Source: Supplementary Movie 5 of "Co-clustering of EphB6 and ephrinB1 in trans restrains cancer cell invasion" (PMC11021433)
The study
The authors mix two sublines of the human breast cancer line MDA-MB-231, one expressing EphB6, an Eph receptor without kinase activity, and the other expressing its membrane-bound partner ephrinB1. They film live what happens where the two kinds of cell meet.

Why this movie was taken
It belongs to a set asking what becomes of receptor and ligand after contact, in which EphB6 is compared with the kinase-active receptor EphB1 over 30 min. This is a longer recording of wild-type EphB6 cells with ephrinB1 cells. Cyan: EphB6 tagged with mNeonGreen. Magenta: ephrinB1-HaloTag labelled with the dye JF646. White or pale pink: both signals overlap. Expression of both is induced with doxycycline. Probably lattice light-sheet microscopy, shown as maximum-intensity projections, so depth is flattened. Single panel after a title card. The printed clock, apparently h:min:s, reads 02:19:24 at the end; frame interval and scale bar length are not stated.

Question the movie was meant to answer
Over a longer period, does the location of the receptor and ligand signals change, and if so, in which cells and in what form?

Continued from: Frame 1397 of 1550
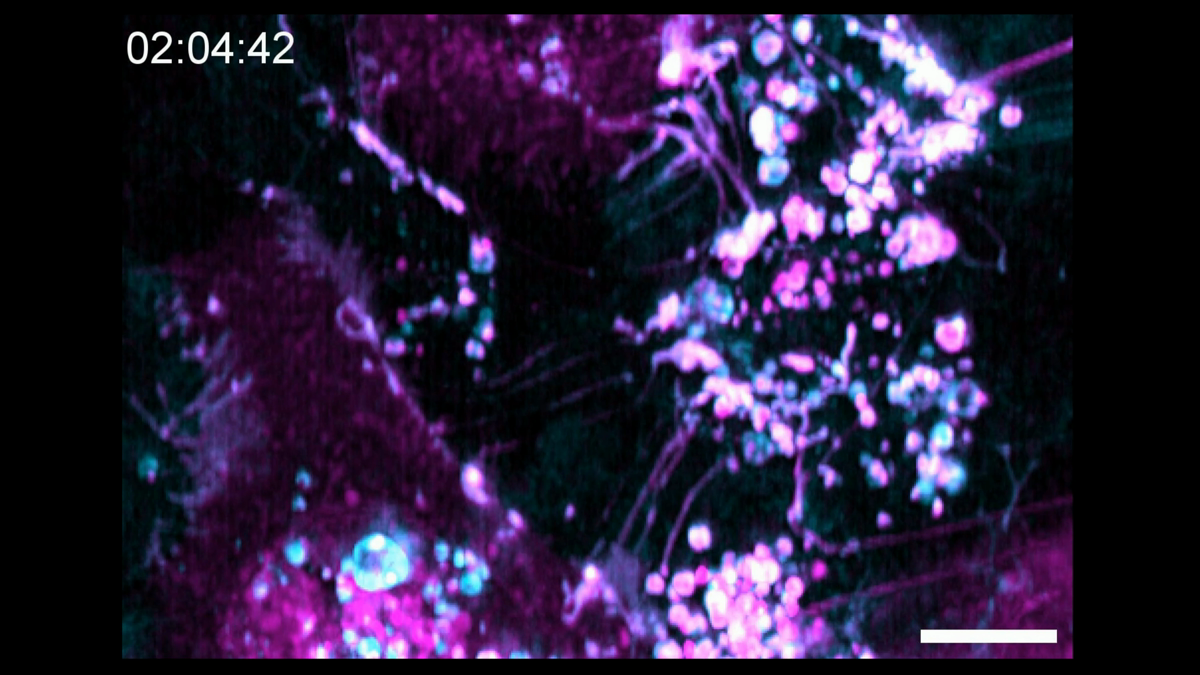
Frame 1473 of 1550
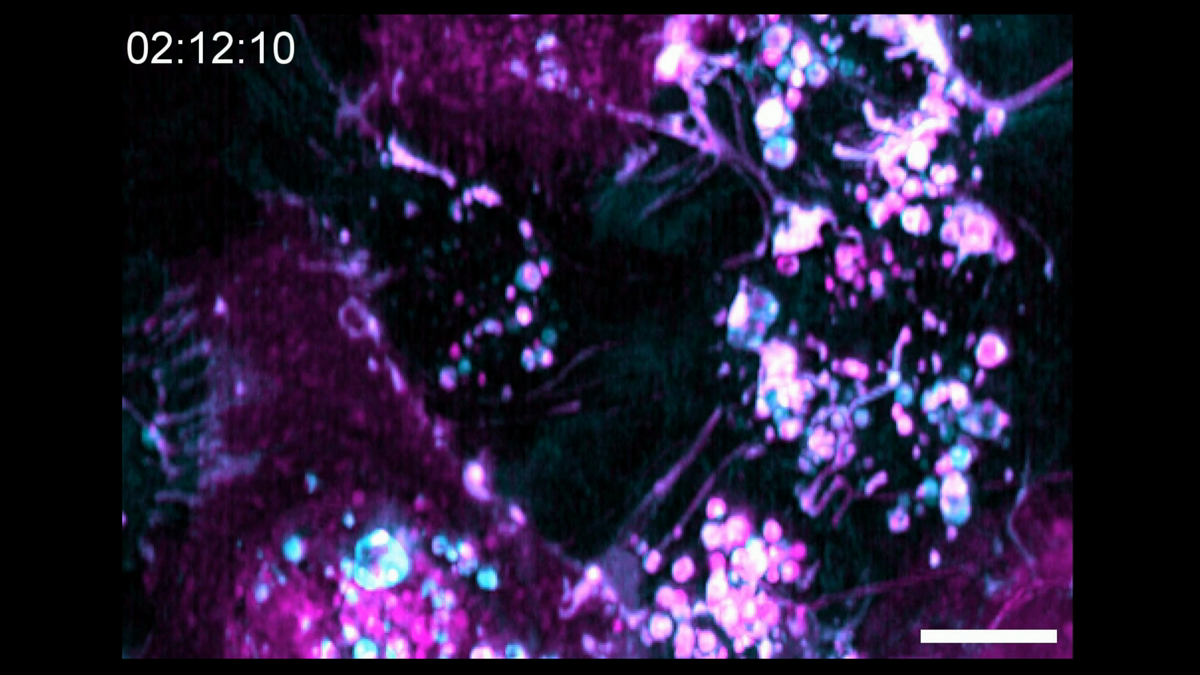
The central EphB6 cell pulls steadily away from the left ephrinB1 cell, taking clustered receptor and ligand with it as several tethers fail. Its vesicle groups drift together while the ephrinB1 cell border and the lower-right pack stay put, so the EphB6 cell's contents are moving. The lower edge head lengthens and packs flush against dual-labelled bodies, and by 2:12 the brush fibres end short of it. The upper head narrows to a bar pressed onto the speckled EphB6-rich body. With less membrane holding them outside, these heads are strong candidates for engulfment, but no separate vesicle is seen to form and overlap in depth remains possible.

The upper-left EphB6 cell's strand comes nearest to showing a piece cut free. Its two halves meet again by about 2:07, then a bead at its tip parts at about 2:09:20 and joins that cell's round, dual-labelled bodies by about 2:10. A faint thread still trails to it at first, so the bead may be drawn-out surface membrane and not a vesicle.

The bent bridge loses its link to the ephrinB1 cell's fibre between 2:10:47 and 2:12:10, then lies folded beneath the vesicles, as surface membrane would after tension is released. Elsewhere tethers hold: the upper ephrinB1 cell's fan bundles into a thicker trunk joined to its head, and the upper-right contact frays into fingers while keeping its long fibre.

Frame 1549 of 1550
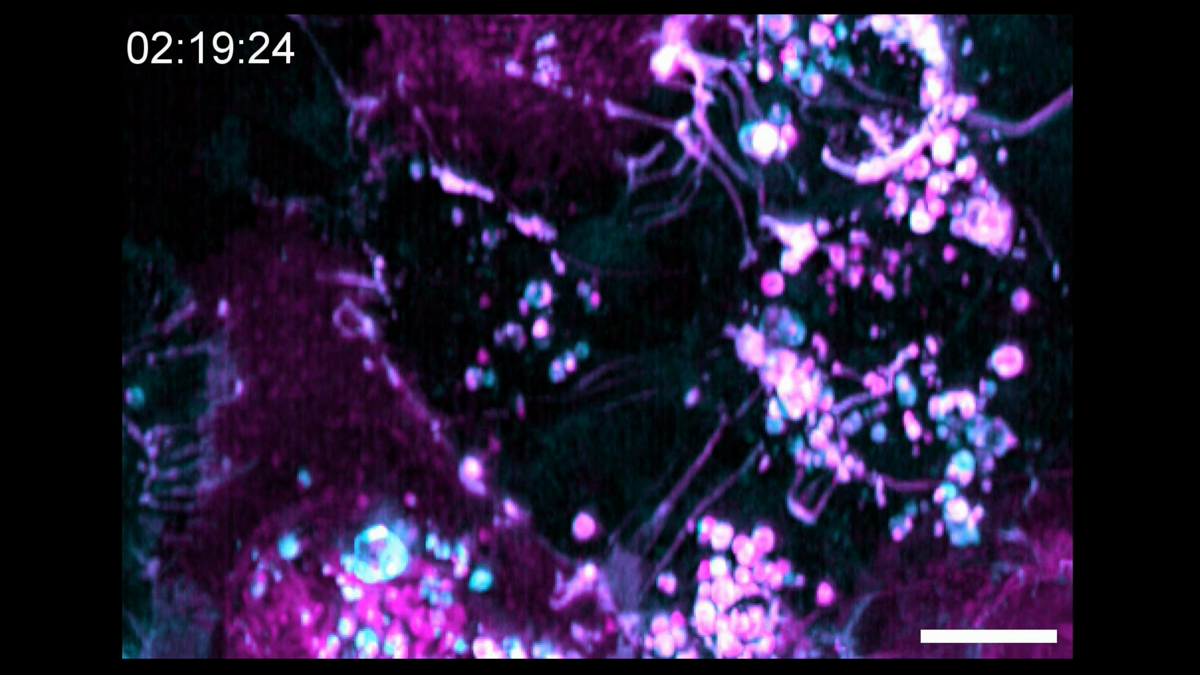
Single dual-labelled bodies leave the lower-right EphB6 cell's pack and move as discrete vesicles, probably motor-driven. From about 2:13, several enter the gap beside the brush fibres. One returns toward the pack by about 2:18-2:19, while another settles near the left ephrinB1 cell's border by 2:17. Proximity to a contact therefore does not show where a vesicle formed.

The upper-left EphB6 cell's strand fragments further: a short, rounded piece separates from its end at about 2:12:30. It later lengthens again beside the cell's bodies, so cutting a strand does not by itself make a vesicle.

At the central EphB6 cell, the upper bar rounds up, slips off the speckled body by about 2:14 and joins the lower head as a spiky mass. I now rate its engulfment less likely than sliding along the surface. The folded bridge opens into an angular loop with a fine fibre, as membrane under renewed tension would. The upper-right fingers gather into a thick, curved cable, while the upper ephrinB1 cell's trunk splays again.

Over the recording, dual-labelled cargo is overwhelmingly associated with EphB6 cells, favouring trans-endocytosis into them, but entry was never directly resolved. EphB6-rich bodies over the left ephrinB1 cell leave reverse transfer possible.

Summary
EphB6 and ephrinB1, anchored in opposing cells, bind where the cells touch and form co-clusters that act as mechanical tethers. Contacts and dual-labelled, vesicle-like bodies already existed when recording began. During the first 43 min, the left ephrinB1 cell drew back and its contact patches stretched into spikes. The central EphB6 cell recoiled within about 20 s of 1:00:03. From about 1:15 it pulled in its near edge, gathering clustered membrane into compact heads on thinning fibres rooted on the ephrinB1 side. A fibre separated at about 1:26-1:27, and more let go up to 2:12, leaving most clustered material with the EphB6 cell. Actomyosin tension probably drives this. Dual-labelled bodies moved with EphB6 cells and shuttled to and from the contacts. A new contact on the left ephrinB1 cell's far side formed a patch at about 1:38-1:41 and later drew into spikes. Another EphB6 cell advanced between the ephrinB1 cells, and its strand broke into pieces from about 2:00. Membrane was thus clustered, stretched, hauled in, released and fragmented, but its engulfment was not resolved.

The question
Partly answered. Location does change: receptor and ligand shift from broad patches and strands at contacts (frame 217) to spikes (frame 541), heads at the EphB6 cell's edge (frames 917-1157), then masses among its vesicle-like bodies (frames 1473-1549). Round bodies carrying both proteins are found overwhelmingly in EphB6 cells. Those in the central cell moved with it during the recoil (frame 725), and single bodies later left the lower-right pack (frame 1549). Composition changes too: about a third of compact bodies around the central EphB6 cell are ephrinB1-dominant in the first hour and about two thirds after 1:53, while bodies over the left ephrinB1 cell show no such trend. That fits added ligand or lost EphB6 signal, but only 10-30 bodies were counted per frame, the display is partly saturated and bodies of other cells may enter the count. All this supports the title card's claim of internalization into EphB6 cells. However, many bodies predate the recording, bodies visit contacts and return (frames 634-685), the one bead seen leaving a strand (frame 1444) was not shown entering a cell, and flattened depth cannot separate inside from surface. The paper's 30-min EphB1 recording shows small clusters at the tips of ephrinB1 fibres, whereas its EphB6 recording shows long, thick strands like those here, captioned as more resistant to endocytosis. Slow, incomplete uptake would reconcile the two EphB6 movies.

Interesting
EphB6-rich bodies, one large, stay over the lower left ephrinB1 cell throughout and barely moved when the central EphB6 cell recoiled. Similar bodies lie over ephrinB1 cells in two of the paper's other EphB6 movies, and EphB2-ephrinB1 complexes are known to be taken up in both directions [PMC6781437]. Reverse transfer is therefore plausible; an overlying EphB6 cell or mixed expression could look the same. Confidence in persistence is high, in reverse transfer low to moderate. Unprojected volumes and a separate cytosolic marker in each subline would test it.

Tethers appear to fail mainly near the EphB6 side or along thin fibres, leaving rooted remnants on the ephrinB1 cell. A kinase-inactive receptor may thus support mechanical membrane extraction. Confidence is moderate for the asymmetry, low for the mechanism. Myosin II inhibition in one subline at a time, with a membrane-tension probe, would test it.

Neighbouring bodies range from EphB6-rich to ephrinB1-rich, perhaps reflecting sorting, unequal degradation or acid dimming of mNeonGreen, whose pKa is 5.7 [PMC6508812]. The variation is clear, its cause unknown. Rab5, Rab7 and LAMP1 markers, bafilomycin and pulse-labelled HaloTag would distinguish these and reveal each body's age.

